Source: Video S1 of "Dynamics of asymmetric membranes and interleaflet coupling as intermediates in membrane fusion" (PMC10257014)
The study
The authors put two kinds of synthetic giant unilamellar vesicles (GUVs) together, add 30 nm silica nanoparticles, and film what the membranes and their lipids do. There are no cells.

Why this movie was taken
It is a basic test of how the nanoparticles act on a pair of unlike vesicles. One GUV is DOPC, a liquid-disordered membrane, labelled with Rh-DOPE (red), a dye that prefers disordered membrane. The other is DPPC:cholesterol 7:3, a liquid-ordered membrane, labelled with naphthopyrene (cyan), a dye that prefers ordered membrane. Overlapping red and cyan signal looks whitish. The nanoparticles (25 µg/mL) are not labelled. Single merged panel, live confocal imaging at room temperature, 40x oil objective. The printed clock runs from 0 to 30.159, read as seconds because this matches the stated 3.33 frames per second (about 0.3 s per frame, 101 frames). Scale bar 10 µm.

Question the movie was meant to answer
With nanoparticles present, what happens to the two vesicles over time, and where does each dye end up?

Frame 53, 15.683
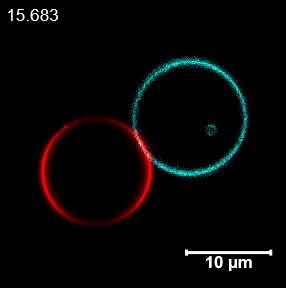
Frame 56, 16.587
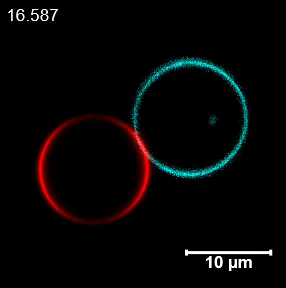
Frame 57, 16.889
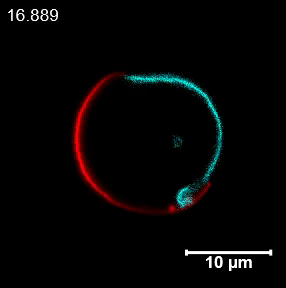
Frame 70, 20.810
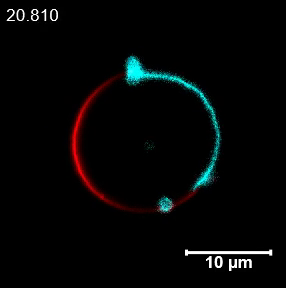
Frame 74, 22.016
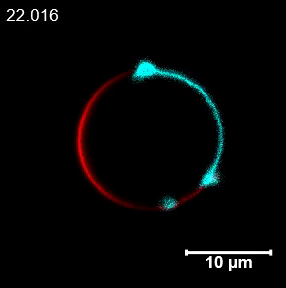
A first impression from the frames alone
The separating wall may leave as a single fragment hinged to one side, suggesting the pore opened off-centre. Within one frame the wall disappears, and a curled naphthopyrene-rich fold with an Rh-DOPE bead appears at only one border. It rounds up into a ball on or slightly inside the DOPC contour, with some Rh-DOPE speckle in it. A pore opening in the middle of the wall should retract it more evenly to the whole rim. The inference is that a pore opened at the contact edge away from the fold and the wall swung to the other side and closed on itself. In yeast vacuole fusion, rim fusion is known to cut the shared wall loose as an internal fragment made from both membranes. Dimming that started at the contact rim agrees. The single section and 0.3 s interval do not show the pore.

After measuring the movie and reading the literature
Vesicle fusion leaves a one-sided membrane ball
When two unlike artificial vesicles fuse, a ball of the stiffer membrane appears at one side of the join, but it holds almost none of the red dye, and another event in the paper shows a similar ball while the shared wall is still intact, so it does not show that the wall opened off-centre or left in one piece.

Two tests came out against the idea that the wall left as one fragment through an off-centre pore, and the pore position itself cannot be tested at 0.3 s in one section.

The observation holds in this one event. One frame after the last image of two touching vesicles, a curled naphthopyrene-rich fold hangs from the ordered membrane at the lower border only. By the next frame it is a 2 um ball on the disordered membrane.

First, the ball is not a sample of both walls. The wall carries about five times more rhodamine than naphthopyrene signal; the ball carries a quarter or less, and less still after removing the contour beneath it. It is ordered-phase membrane. Fusing two tense spheres leaves 170-200 um2 of spare membrane, over ten times the ball. In Video S3 naphthopyrene blobs appear at both borders although the wall had almost none.

Second, one-sidedness does not locate a pore. Fig. S5 shows a bright ordered-phase body at one end of a red wall that is still intact. Ordered membrane can therefore collect at one edge before any pore is visible. Here nothing gathers in the section before frame 57, so that route is not shown either. The upper border also gains a larger blob by frame 66.

The dimming is real but mixed. Naphthopyrene in the wall halves over about two seconds, starting at the upper-left end, opposite the later fold (slope 0.148 frames per pixel, 95% 0.105-0.192). Rhodamine rises in the reverse order, first toward the fold side, and the contact shape changes meanwhile. Half the naphthopyrene with extra rhodamine is the pattern the paper uses to recognise hemifusion, so a brief hemifused stage is plausible in this 'direct' event.

Off-centre opening does occur in this system, in one of the two other fusing movies. In Video S2 a two-dye flap with a red bead at its tip shortens from 9.1 to about 0.4 um toward one rim over about 160 s. Fig. 3 skips this interval. It leaves no naphthopyrene ball, so it supports the pore half of the idea, not the fragment half.

The paper shows such bodies in Figs. 1, 4 and S5; the legends and passages read do not discuss them. Rim and vertex pores are known from theory, simulation and yeast vacuoles. Verdict: ball confirmed, off-centre pore here undecided (45%), two-membrane fragment unlikely (5%). Z-stacks and faster imaging would decide.

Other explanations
1) Surplus Lo membrane folded at the border, unrelated to the wall: about 45% for the ball. FOR: area 981 um2 before, 779 if volume is conserved, 814 observed, leaving about 170-200 um2 to fold, over ten times the ball; S3 makes Npy blobs at both borders from a wall almost without Npy. AGAINST: first fold in the section is on one side only.
2) Lo membrane expelled from the wall to one edge before the pore, as Fig. S5 suggests in 1 event: about 25%, overlapping with the 35% for an Lo wall share. FOR: wall Npy halves before opening; the ball is Lo-rich. AGAINST: no Npy build-up in the section before frame 57, and half the wall Npy is still there.
3) Central pore with remnants around the rim, one caught by the section: 30%. FOR: later upper blob. AGAINST: it comes about 2 s late.
4) Vesicle already present: 5%. FOR: Npy vesicles in the lumen. AGAINST: the known one is separate in frame 57; the new object starts as an open curl on a thread.
5) Scan smear or saturation: under 3%. The ball lasts 18 frames and few pixels saturate (checks failed, 11, 22).
Percentages for pore position and ball origin are separate scales.

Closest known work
Nearest: PMC11365115 (passages opened), simulation and theory: pores form preferentially at the hemifusion-diaphragm rim. Same: rim opening. Differs: nanometre scale, no Lo/Ld pair, no micron-scale flap.
PMC8071795 (passages opened): review of rim and vertex pores, citing Nikolaus 2010 and Risselada 2014. Same: asymmetric opening at the contact edge. Differs: mainly simulation and protein-driven.
PMC6299085 (passages opened): yeast vacuoles fuse at the vertex ring and the boundary membrane is excised as an intralumenal fragment. Differs: the ball here is Rh-poor and the S2 flap is resorbed.
PMC5374201 (abstract only): hemifused GUVs with SNAREs.
Not opened: Nikolaus 2010, Wang 2002, the authors' 2021 Langmuir paper.
What is left as new: one directly visible micron-scale hinged wall flap between Lo and Ld GUVs (S2, 1 event), and a one-sided Lo-rich ball (main movie, 1 event).

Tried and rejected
First draft read the dimming order as support for an upper-left start; the Rh order runs the other way over the clearly rising part, so this was weakened. Overlap of fitted circles (about -1 to 4 px) is unreliable for contact size. Filled-hole area failed on the broken contour; circle fits (about 70 px, 8.05 um) were used. A fixed-line profile missed the S2 flap; connected two-dye pixels were used. Ball area close to wall area (both near 12 um2) was dropped as proof, because of blur and the large surplus membrane. The red bead was not traced to the wall: similar beads sit on the DOPC membrane before fusion.

